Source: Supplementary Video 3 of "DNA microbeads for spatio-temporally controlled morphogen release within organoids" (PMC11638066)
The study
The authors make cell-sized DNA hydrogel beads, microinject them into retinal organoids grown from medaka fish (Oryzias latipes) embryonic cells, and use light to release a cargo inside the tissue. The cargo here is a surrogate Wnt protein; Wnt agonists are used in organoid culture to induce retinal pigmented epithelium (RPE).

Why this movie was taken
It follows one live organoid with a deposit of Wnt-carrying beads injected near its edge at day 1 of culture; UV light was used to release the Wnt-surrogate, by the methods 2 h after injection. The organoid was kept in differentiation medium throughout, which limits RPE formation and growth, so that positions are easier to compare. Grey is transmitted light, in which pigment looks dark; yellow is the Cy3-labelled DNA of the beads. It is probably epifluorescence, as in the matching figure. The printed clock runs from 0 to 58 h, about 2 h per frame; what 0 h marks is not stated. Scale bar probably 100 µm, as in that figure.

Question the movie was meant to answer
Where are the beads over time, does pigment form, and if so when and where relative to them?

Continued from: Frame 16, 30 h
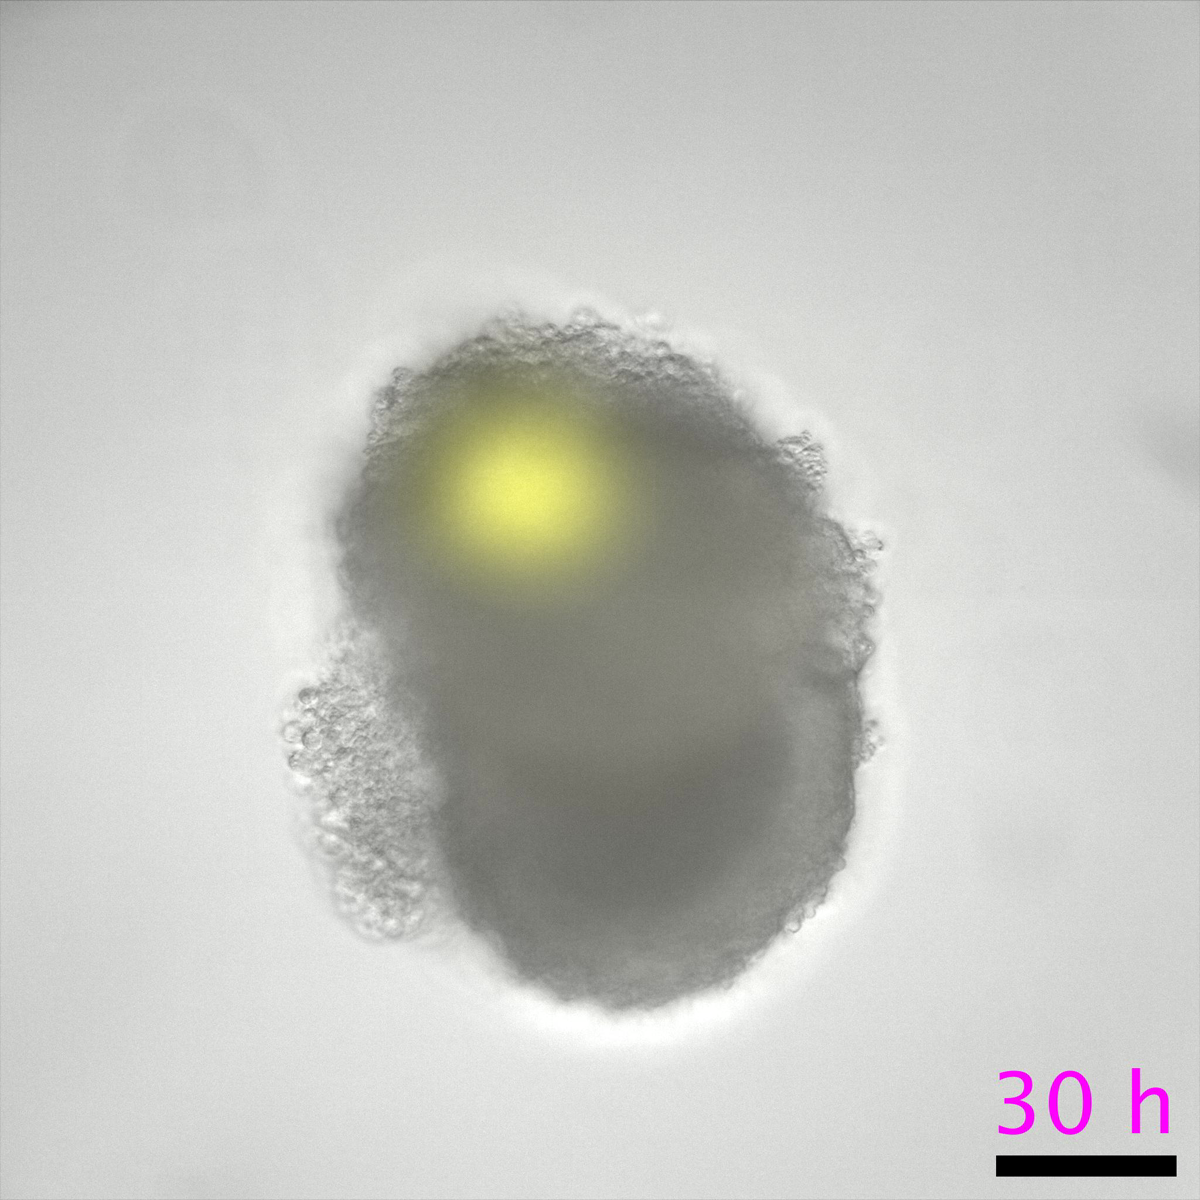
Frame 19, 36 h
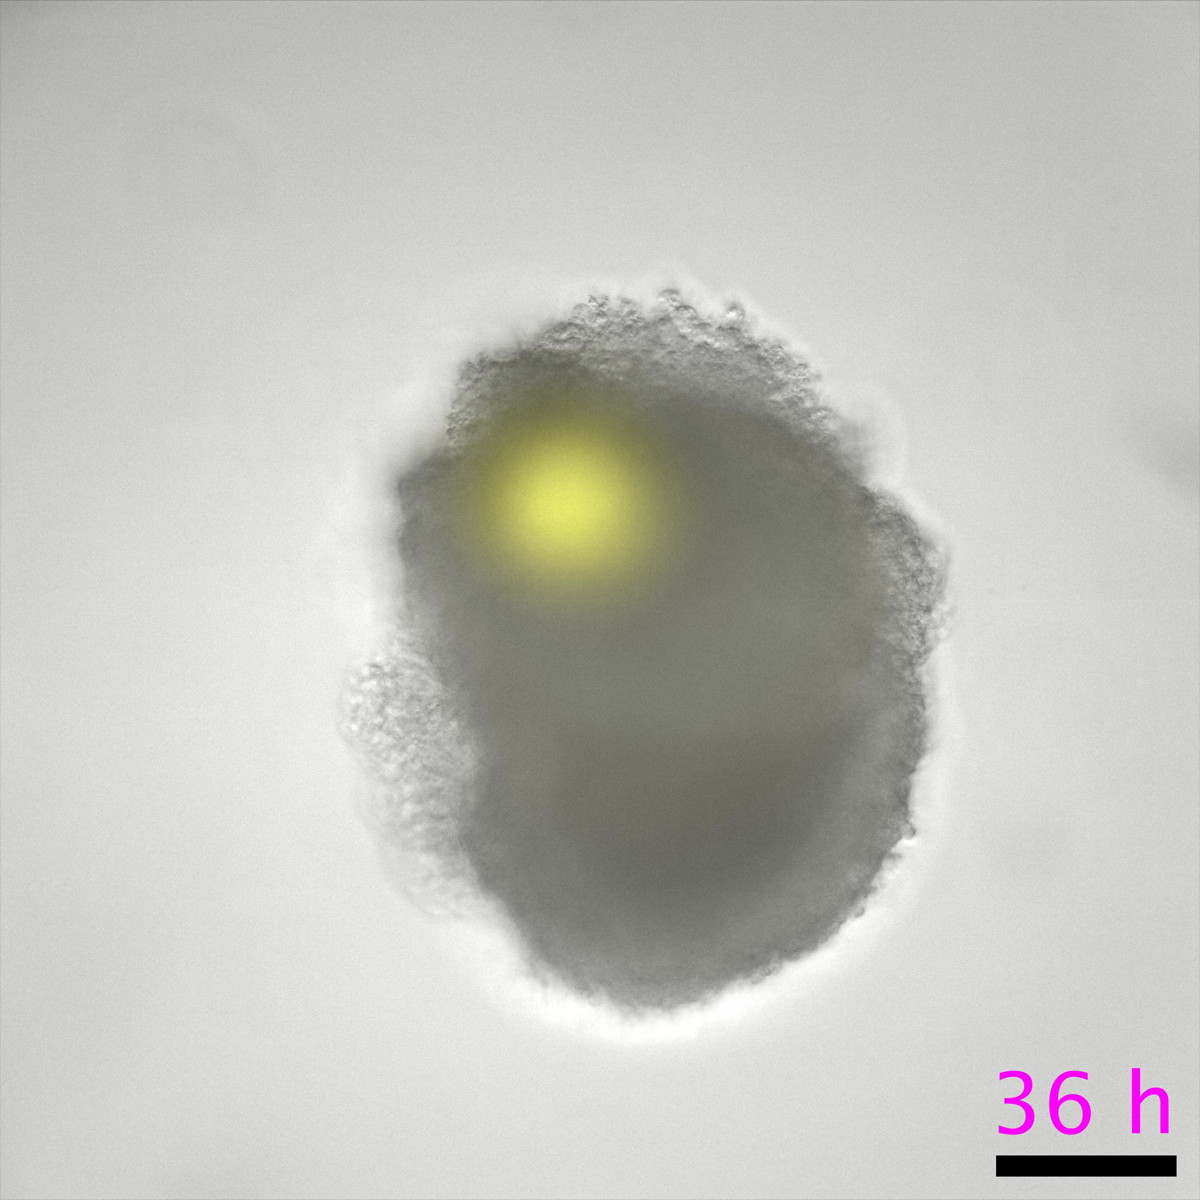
The tissue around the beads is probably starting to make melanin. A faint dark arc appears between the deposit and the nearby margin, barely visible at 32 h and clearer at 34 and 36 h. By 36 h that tissue passes only about 70% as much light as the rest of the organoid, against about 85% at 30 h, while the tissue on the inner side of the beads stays at about 90%. Focus on the beads is similar throughout, so defocus does not explain the deepening, though the tissue could also be thickening there. The arc has no resolved cells, and this early it is suggestive rather than proof of RPE.

The organoid keeps its overall size, and the bead-bearing end now separates more clearly into compact tissue and a looser cap. The pale, granular layer of rounded cells beyond the beads has become deeper, from about 35–45 to 55–60 µm, and meets the denser tissue at a step. Poorly integrated cells may be accumulating or being sorted outward, but a tilt that exposes more of the surface would look the same. The cell cluster on the bead-side flank travels with the organoid as it drifts by about 30 µm, so these cells are attached rather than floating free.

The beads stay together, lying slightly deeper from the end of the cap, mostly because the cap now extends further. Their Cy3 spot has barely changed. The opposite crescent remains diffuse and does not share the new darkening.

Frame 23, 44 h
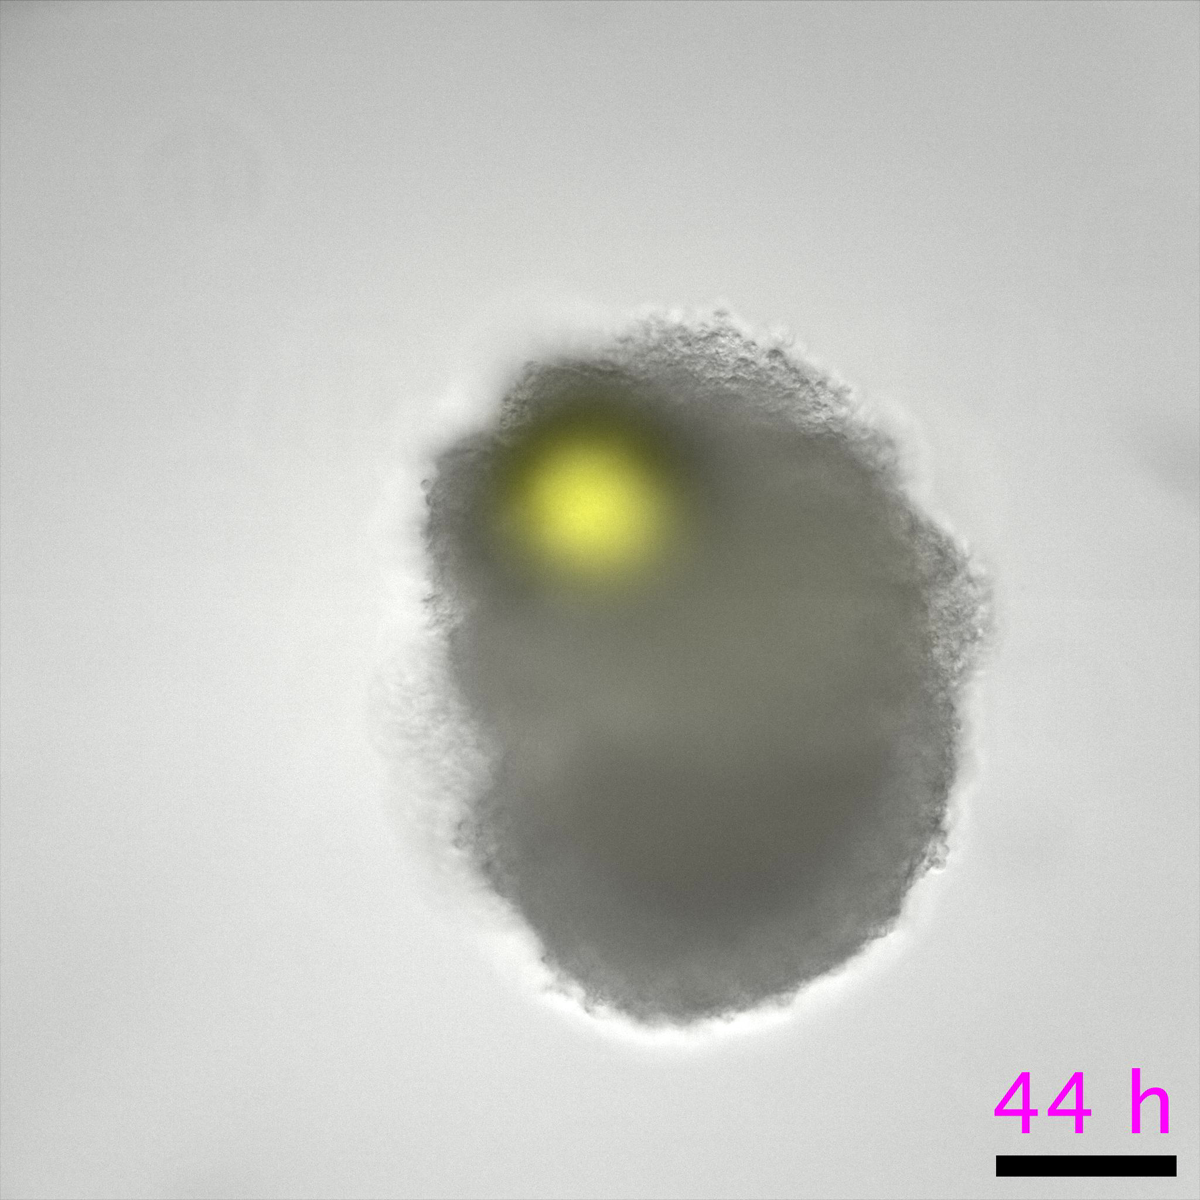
The tissue around the beads is now very probably making melanin. The dark arc between the bead deposit and the nearby margin, already faint at 36 h, deepens at every step through 38, 40 and 42 h and is strongest at 44 h. Light passing its darkest part falls from about 70% to 40% of that through the rest of the organoid. The arc also extends along both sides of the deposit, but tissue on the inner side, toward the organoid's centre, is hardly darker. Unlike the opposite crescent, this zone is new, deepens steadily and lies beside the Wnt source, as expected if nearby progenitors took an RPE fate and are now filling melanosomes. A delay of many hours fits the need to express pigment enzymes first. It is still blurred, with no resolved pigmented cells, so thickening or tilt could contribute, and one organoid cannot show that Wnt caused it.

The beads stay compact in the same shoulder. Their Cy3 spot narrows at 38 h in one step, which is focus, and a little more afterwards, perhaps from light absorption by pigment. The loose-cell cap has thinned to about 45 µm and the flank cluster has blurred, so the deeper cap at 36 h was probably partly a matter of tilt.

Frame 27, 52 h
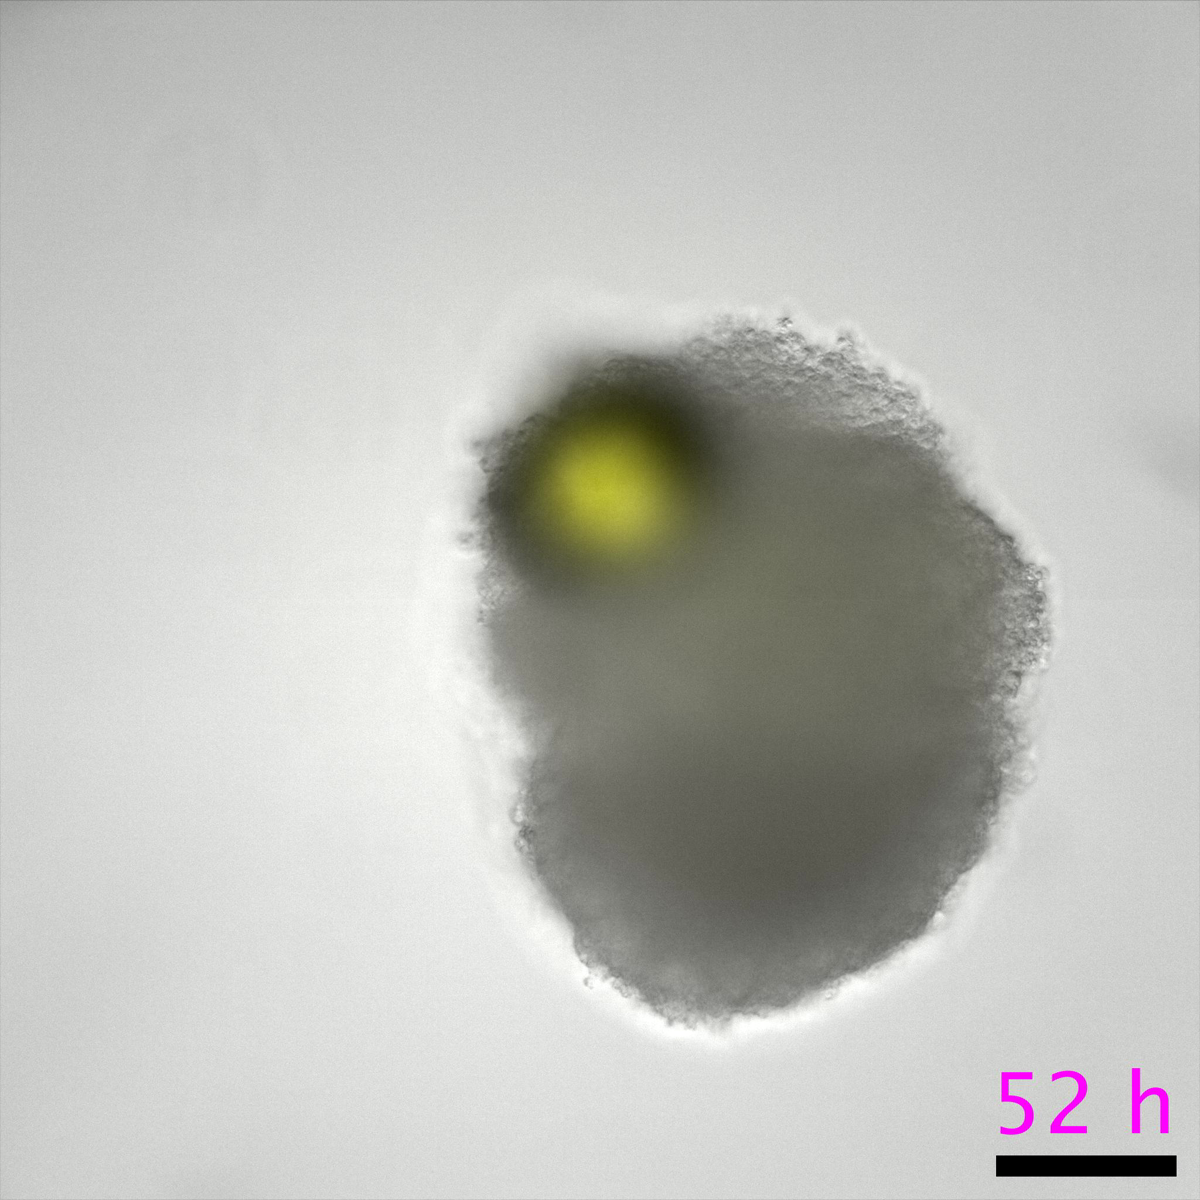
The tissue around the beads is now almost certainly making melanin. The dark zone was still moderate at 46–48 h, deepens clearly by 50 h, when focus also sharpens, and is near black at 52 h, mostly toward the nearby margin and on the side facing away from the hollow flank. The side toward the hollow flank has darkened too, to about half the light of the rest of the organoid, and only the inner side, toward the organoid's centre, stays distinctly paler. The zone has darkened more than it has spread: its darkest part passes less than half the light it did at 44 h, while its area grows by only about a fifth, to a patch up to 130 µm long. That is expected if cells already committed to RPE keep filling their melanosomes. The opposite crescent and the rest of the organoid darken only about 8%, so general thickening or lighting is unlikely. Dying tissue around the injection would scatter light but probably not become this dark. The blur suggests pigment outside the focal plane, so individual RPE cells cannot be resolved.

The beads remain compact within this patch, still slightly to its inner side. Their duller appearance mostly reflects less transmitted light, with perhaps some Cy3 absorption by melanin, rather than DNA loss. Pigment close to the source fits local Wnt action, although cause needs controls. The loose flank cluster has largely gone from view, through shedding or a slight roll.

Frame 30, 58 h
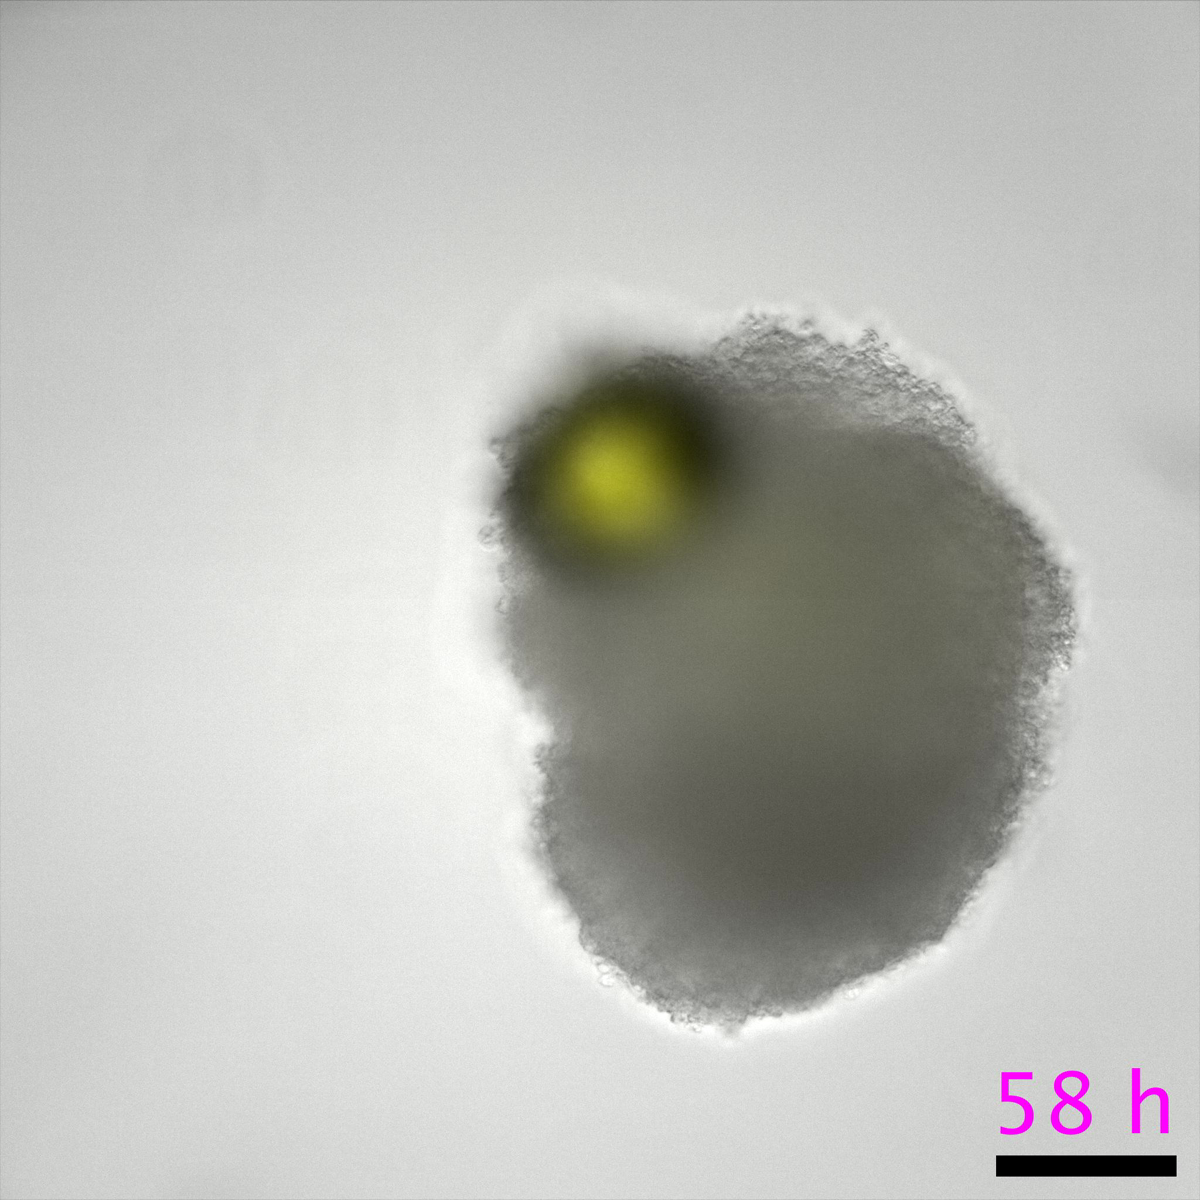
The RPE-like patch is still maturing: its cells are probably adding melanin, and it is closing around the beads from the inner side. Tissue toward the organoid's centre, the palest side at 52 h, falls from about 75% to 60% of the light through the rest of the organoid, and tissue over or under the deposit darkens as well, while the side toward the hollow flank, already dark, changes less. The beads therefore come to lie near the middle of the patch. It still spans only about 125 µm, so either a few more cells beside the beads are pigmenting or late ones are catching up. The darkest tissue is already near black, so further melanin there would be hard to see.

The Cy3 spot narrows slightly as its edges dim, probably because pigment lies in the light path, though focus may contribute. The hollow sharpens to a small notch as the organoid drifts about 13 µm, which could be bending or a slight roll.

Over the movie, the beads stayed in one shoulder and pigment appeared only around them, from a faint arc at 32–36 h to unmistakable darkening by 44 h. The distant crescent never became melanin-dark. Medaka retinal organoids without Wnt activation showed no significant pigment at days 3–4 (PMC8275126), so a local Wnt response is the likeliest reading. But labelled Wnt in the study's own Video 2 spreads through over half of a small organoid's outline within 2 h, so the tight patch may reflect dose or competence rather than how far Wnt travels. Excluding injection, UV or pre-existing bias needs controls, and RPE identity needs markers.

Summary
Retinal progenitors can become neural retina or RPE, and Wnt/β-catenin signalling favours RPE, so a local Wnt source could bias that choice in nearby cells. Melanin appears late, after its synthesis genes are on and melanosomes fill. At 0–6 h the medaka organoid smooths and its outline lengthens into an ovoid, with an epithelium-like rim opposite the beads. By 22 h a smooth dome, probably neuroepithelium, contrasts with a rougher bead-bearing end carrying rounded cells. Between 24 and 26 h the organoid turns in one step, without further elongation; tilt and focus changes limit how much of the earlier shape change is real remodelling. The tissue holds the Cy3-labelled DNA deposit as a compact source in one shoulder throughout. A faint dark arc appears beside it at 32–36 h, is clear by 38–44 h, nears black by 52 h and closes around the beads by 58 h. The patch deepens more than it spreads, so cells already committed to RPE are probably filling with melanin. Wnt release, signalling and the fate decision are not visible here.

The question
The beads stay together near one edge from 0 to 58 h, moving with the tissue. Pigment very probably forms: none is recognisable up to 30 h, a faint arc on the marginal side of the beads appears at 32–36 h, darkening is clear at 38–44 h, and the 52 and 58 h frames show a near-black patch about 125–130 µm long around the beads. The opposite crescent stays diffuse and never darkens comparably. The movie therefore answers where and when clearly at tissue scale, but only partly at cell scale, because individual pigmented cells are blurred. The deposit itself passes light well at first, so the beads did not hide early dark tissue. Earlier medaka retinal organoids showed no significant pigment at days 3–4 without Wnt activation, and all 13 given a pathway activator from day 1 were pigmented by day 4 (PMC8275126), so the pigment fits a Wnt response. Whether Wnt from the beads caused it still needs controls: empty beads, unreleased Wnt and UV alone.

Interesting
Pigment builds up unevenly: first toward the nearby margin, then on the side away from the hollow flank, then toward that flank, and last on the inner side facing the organoid's centre. Peripheral progenitors may be more competent for RPE, which would fit the peripheral neuroepithelium of medaka organoids, or Wnt may spread unevenly. I am confident of the asymmetry but not of its cause, since depth could mimic it. Placing beads centrally and imaging a Wnt reporter with Otx2 in 3D would test this; Mitf is a weaker choice because zebrafish RPE pigments without it (PMC3489725).

The patch stays small although labelled Wnt in the study's Video 2 reaches over half of a small organoid's outline within 2 h. A dose threshold, binding near the source or local competence could confine the response. Confidence is moderate, because that is another organoid and the label shows protein, not signalling. A Wnt reporter at several bead doses would tell.

The smooth rim of the dome at 6–22 h looks granular from about 30 h. The neuroepithelium may lose order or shed cells in this medium, but the turn at 24–26 h and focus are strong alternatives, since part of the smooth edge returns at 28 h. Confidence is low. Membrane and N-cadherin imaging, with a cell-death marker, would tell.

A faint Cy3-channel tint in the interior strengthens through the whole movie, is strongest near the beads and extends far beyond the pigment. It could be released DNA fragments, autofluorescence or scattered light, and it does not map Wnt. In the study's Video 1, Cy3-DNA from beads that break down disperses within minutes, so the compact spot here suggests that most of the scaffold survived. I am fairly sure of the tint but not its source. Bead-free organoids, spectral imaging and separately labelled Wnt would separate these.

